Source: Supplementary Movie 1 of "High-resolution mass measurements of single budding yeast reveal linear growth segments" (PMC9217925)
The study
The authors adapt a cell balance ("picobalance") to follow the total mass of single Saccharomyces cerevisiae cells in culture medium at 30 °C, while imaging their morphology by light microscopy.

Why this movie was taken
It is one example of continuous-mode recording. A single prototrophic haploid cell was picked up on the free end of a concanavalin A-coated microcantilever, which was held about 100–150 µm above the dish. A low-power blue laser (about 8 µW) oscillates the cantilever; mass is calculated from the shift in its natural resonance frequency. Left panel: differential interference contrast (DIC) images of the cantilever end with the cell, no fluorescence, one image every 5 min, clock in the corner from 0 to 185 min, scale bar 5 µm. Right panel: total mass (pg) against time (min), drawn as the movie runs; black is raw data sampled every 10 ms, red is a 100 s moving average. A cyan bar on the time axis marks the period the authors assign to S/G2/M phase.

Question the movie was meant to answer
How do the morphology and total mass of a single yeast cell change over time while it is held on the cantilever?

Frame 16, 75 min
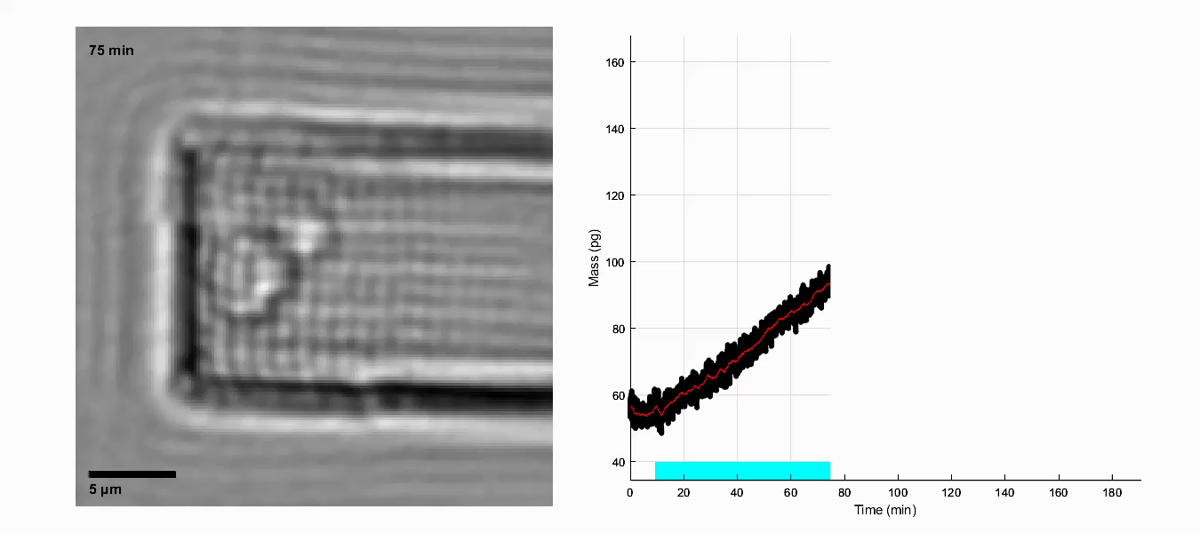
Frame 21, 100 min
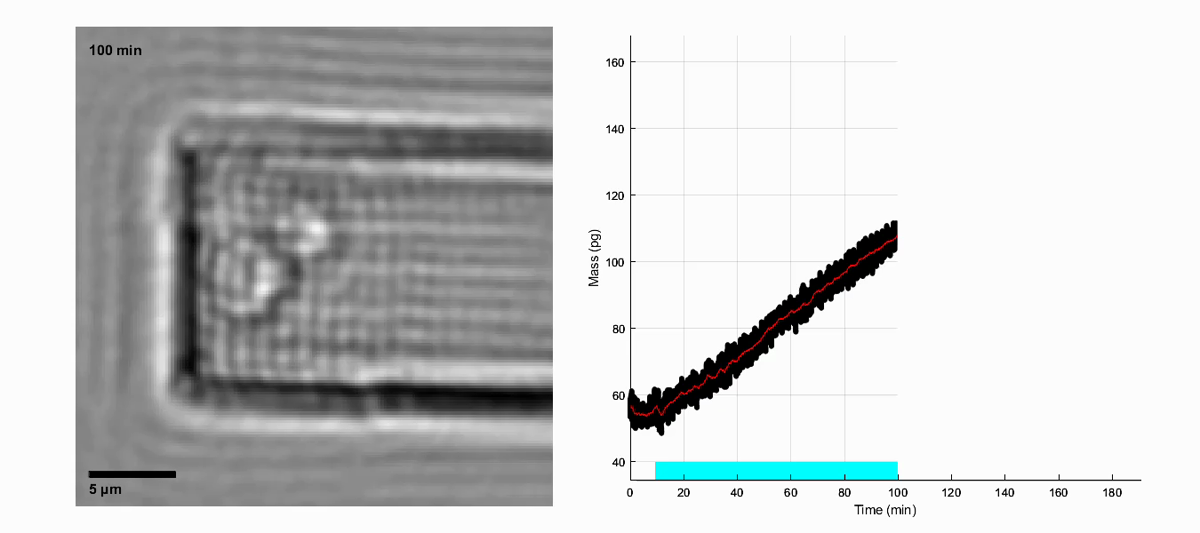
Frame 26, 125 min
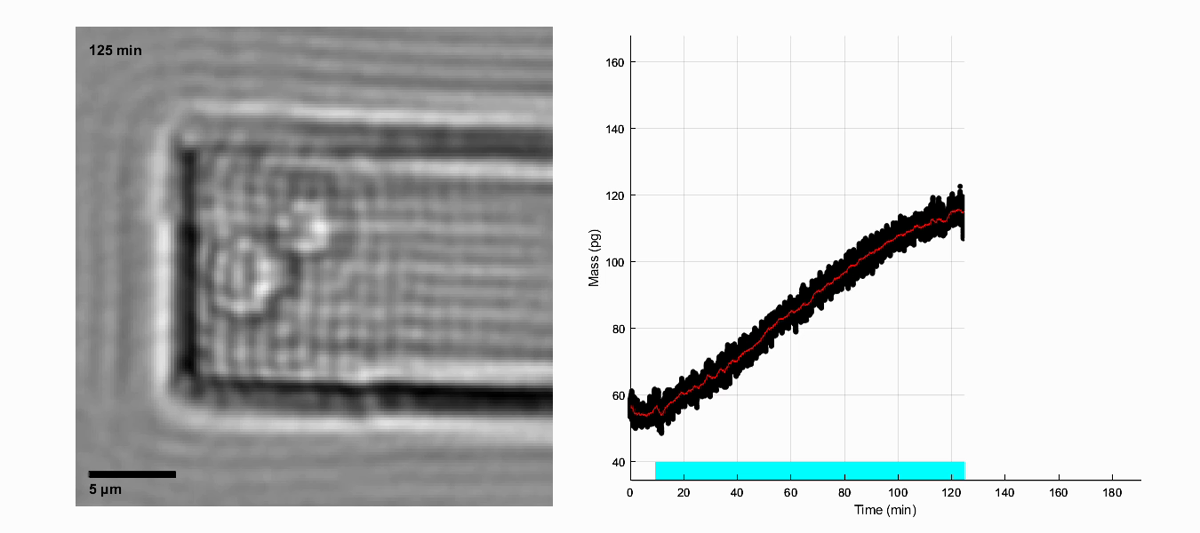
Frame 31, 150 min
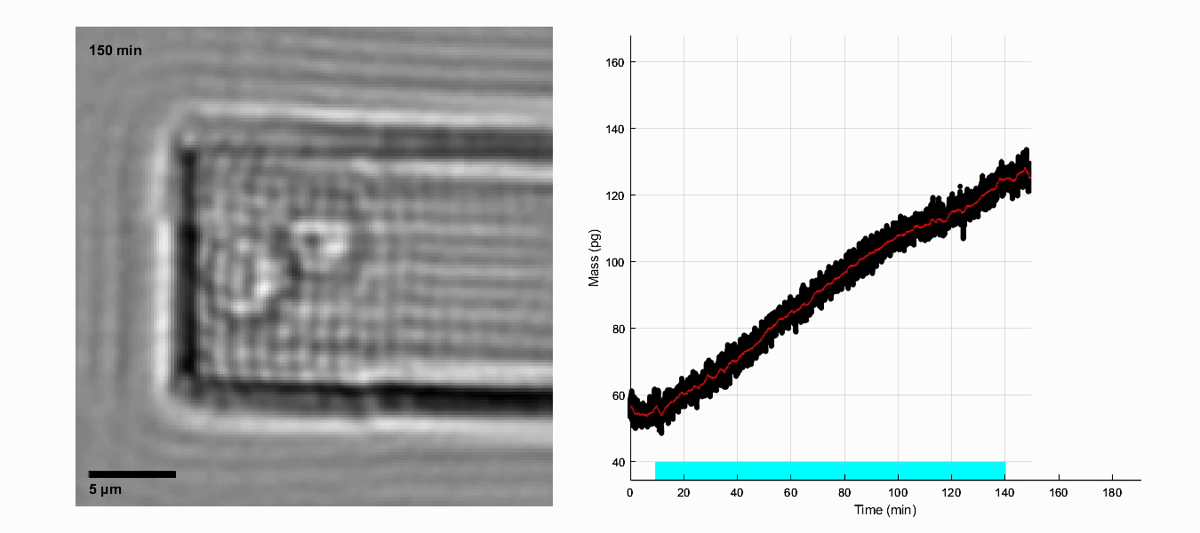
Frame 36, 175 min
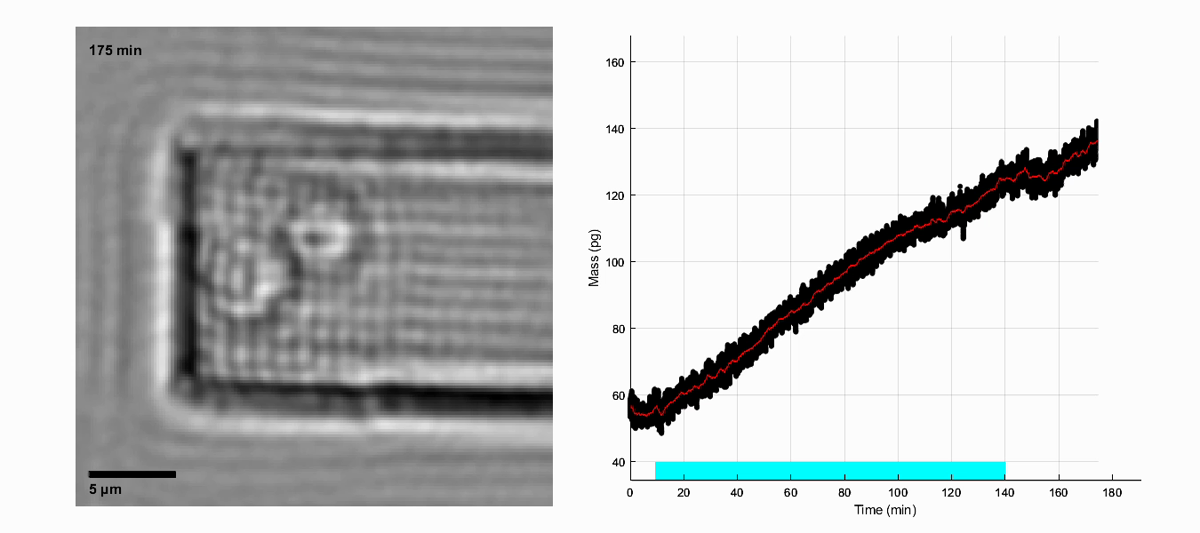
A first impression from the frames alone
Growth slows for about 20 min and recovers before the daughter moves, with a matching pause at the bud edge. Frames: the mass slope halves between about 100 and 120 min, and the bud's outer edge hardly moves at 100-115 min. Both resume by 125-135 min, before the daughter changes position at 135-140 min. Established: bud growth slows late in mitosis, when secretion leaves the bud surface, and protein synthesis is reported to dip before mitotic exit (PMC9970877, cited in the notes). Inference: total mass, and not only surface growth, may fall in rate during mitosis. The recovery argues against lasting nutrient exhaustion. The bud-edge pause is near the image resolution and bud tilt may contribute.

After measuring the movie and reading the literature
Budding yeast's weight gain slows, then resumes
In one budding yeast cell, weight gain falls to about half its usual speed from roughly 97 to 125 minutes and then picks up, one of the growth-rate switches the paper already describes; a matching pause of the bud was not confirmed and a link to cell division was not testable.

The mitotic reading could not be tested: this cell carries no nuclear or ring marker, and the end of budding is placed at 140 min in the movie, about 100-130 min in Fig. 2a, and perhaps 94 min in the best-matching panel of Supplementary Fig. 7 (the match is inference). The slow stretch could be late mitosis, cytokinesis or early G1. The matched pause of the bud came out against the claim.

What is seen, in one cell, is a slowing of mass gain. Digitising the red curve gives 0.64 pg/min at 60-80 min, 0.53 at 80-100, 0.30 at 100-120 and 0.65 at 125-140; a free piecewise fit places the slow stretch at 96-124 min. The shortfall, about 5 pg, is well above smoothed noise, and non-growing controls drift by only a few pg in two hours.

The bud's outer edge is nearly still from about 80 to 115 min along the lever axis, and from 70 min along another line, so the stall starts while mass still climbs fast; along a third line it moves in steps. Movement does resume at 120 min in all three, but the edges sit on a fixed fringe pattern and the bud slowly hollows from about 100 min, as a tilting or defocusing object would.

The recovery runs into the daughter's move at 135-140 min and is followed by a flat or falling stretch to about 157 min. A simpler fit has one slope of 0.36 pg/min from 95 to 169 min, and around a straight line the curve only swings from -1.2 to +2.4 to -3.2 pg. In Movie 2 a daughter shift comes with an apparent gain of about 20 pg. I infer that part of the recovery may be mechanical; this is untested.

Two of five other movies show slow-then-faster growth. In the 19 curves of Supplementary Fig. 7, by eye, up to 8 do so late, 2 earlier and about 9 not at all. That fits the paper's own account: about five segments per cell, each faster or slower than the last, some near zero. Fig. 2a plots this curve and Fig. 5 draws a late near-flat segment followed by a faster one.

A protein-synthesis dip 10-20 min before mitotic exit is published (PMC9970877) and would fit if division is near 140 min. Movie 4, with markers, flattens before Whi5 returns, but its noise leaves this undecided.

Verdict: a real slowdown, already plotted and covered by the paper's main claim; bud coupling not confirmed, cause untested.

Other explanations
1. Late-mitotic dip in biosynthesis (the finding's reading), about 15-20%. For: PMC9970877 reports a protein-synthesis minimum 10-20 min before mitotic exit, near karyokinesis; it fits if division is near 135-140 min; Movie 4 flattens before Whi5 re-entry. Against: no phase marker in Movie 1; the end of budding is inconsistent (movie bar 140 min; Fig. 2a bar fades over about 100-130 min; best-matching Supp. Fig. 7 panel ends at about 94 min; that match is inference), so 100-120 min may be late M, cytokinesis or early G1; about 11 of 19 cells lack a late slow-then-faster stretch.
2. Mechanical or position effect, about 15% for the whole pattern, about 40% as a contributor to the recovery. For: the bud hollows from about 100 min and jumps at 135-140 min; mass swings +2.4 to -3.2 pg around then; in Movie 2 a daughter shift coincides with about +20 pg. Against: the slowing begins about 40 min before the jump, with no abrupt bud change at onset. Untested: no calibration of apparent mass against bud tilt.
3. Instrument drift: under 5%.
4. Nutrient exhaustion or laser damage: low; the rate returns to 0.72 pg/min after 160 min.

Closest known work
Nearest: PMC9217925 (source, opened; read in parts): same cell, same curve, same general claim of rate switches including slow late segments; it does not assign the slow segment to mitosis or relate it to bud-edge motion. Nothing confirmed here is left as new beyond that; only the untested mitotic timing.
PMC9970877 (opened at passages): single-cell protein-synthesis minimum around budding and again 10-20 min before mitotic exit, lipid synthesis peaking mid S/G2/M; similar idea, but from reporters, inhibitors and a model, not direct total mass.
PMC6303410, PMC10309209 (listing only): metabolic cycles in budding yeast; not mass curves.
PMC8798040 (listing only): cell-cycle-dependent volume growth in HeLa cells.
PMC10130656 (listing only): growth attenuation in prolonged arrests of S. cerevisiae; arrested, not cycling.

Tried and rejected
Automatic edge tracking along four directions: the -90 and -20 degree tracks, and the early part of -35, locked on to fixed fringes or the mother's border and were discarded; no bud volume can be had from this image. Frame-to-frame change in the bud region shows no quiet spell unique to 100-115 min: similar low values occur at 75-85 min and are close to the mother's. Curves of Movies 2, 3, 5 and 6 were digitised in pixels but not converted to slopes; Fig. 4 rates were used for Movies 2 and 3. The Supp. Fig. 7 count is by eye, by one reader, not aligned to any marker. Two searches for mitotic growth-rate papers found nothing closer. All 40 calls were used before this check, so no further test could be run.

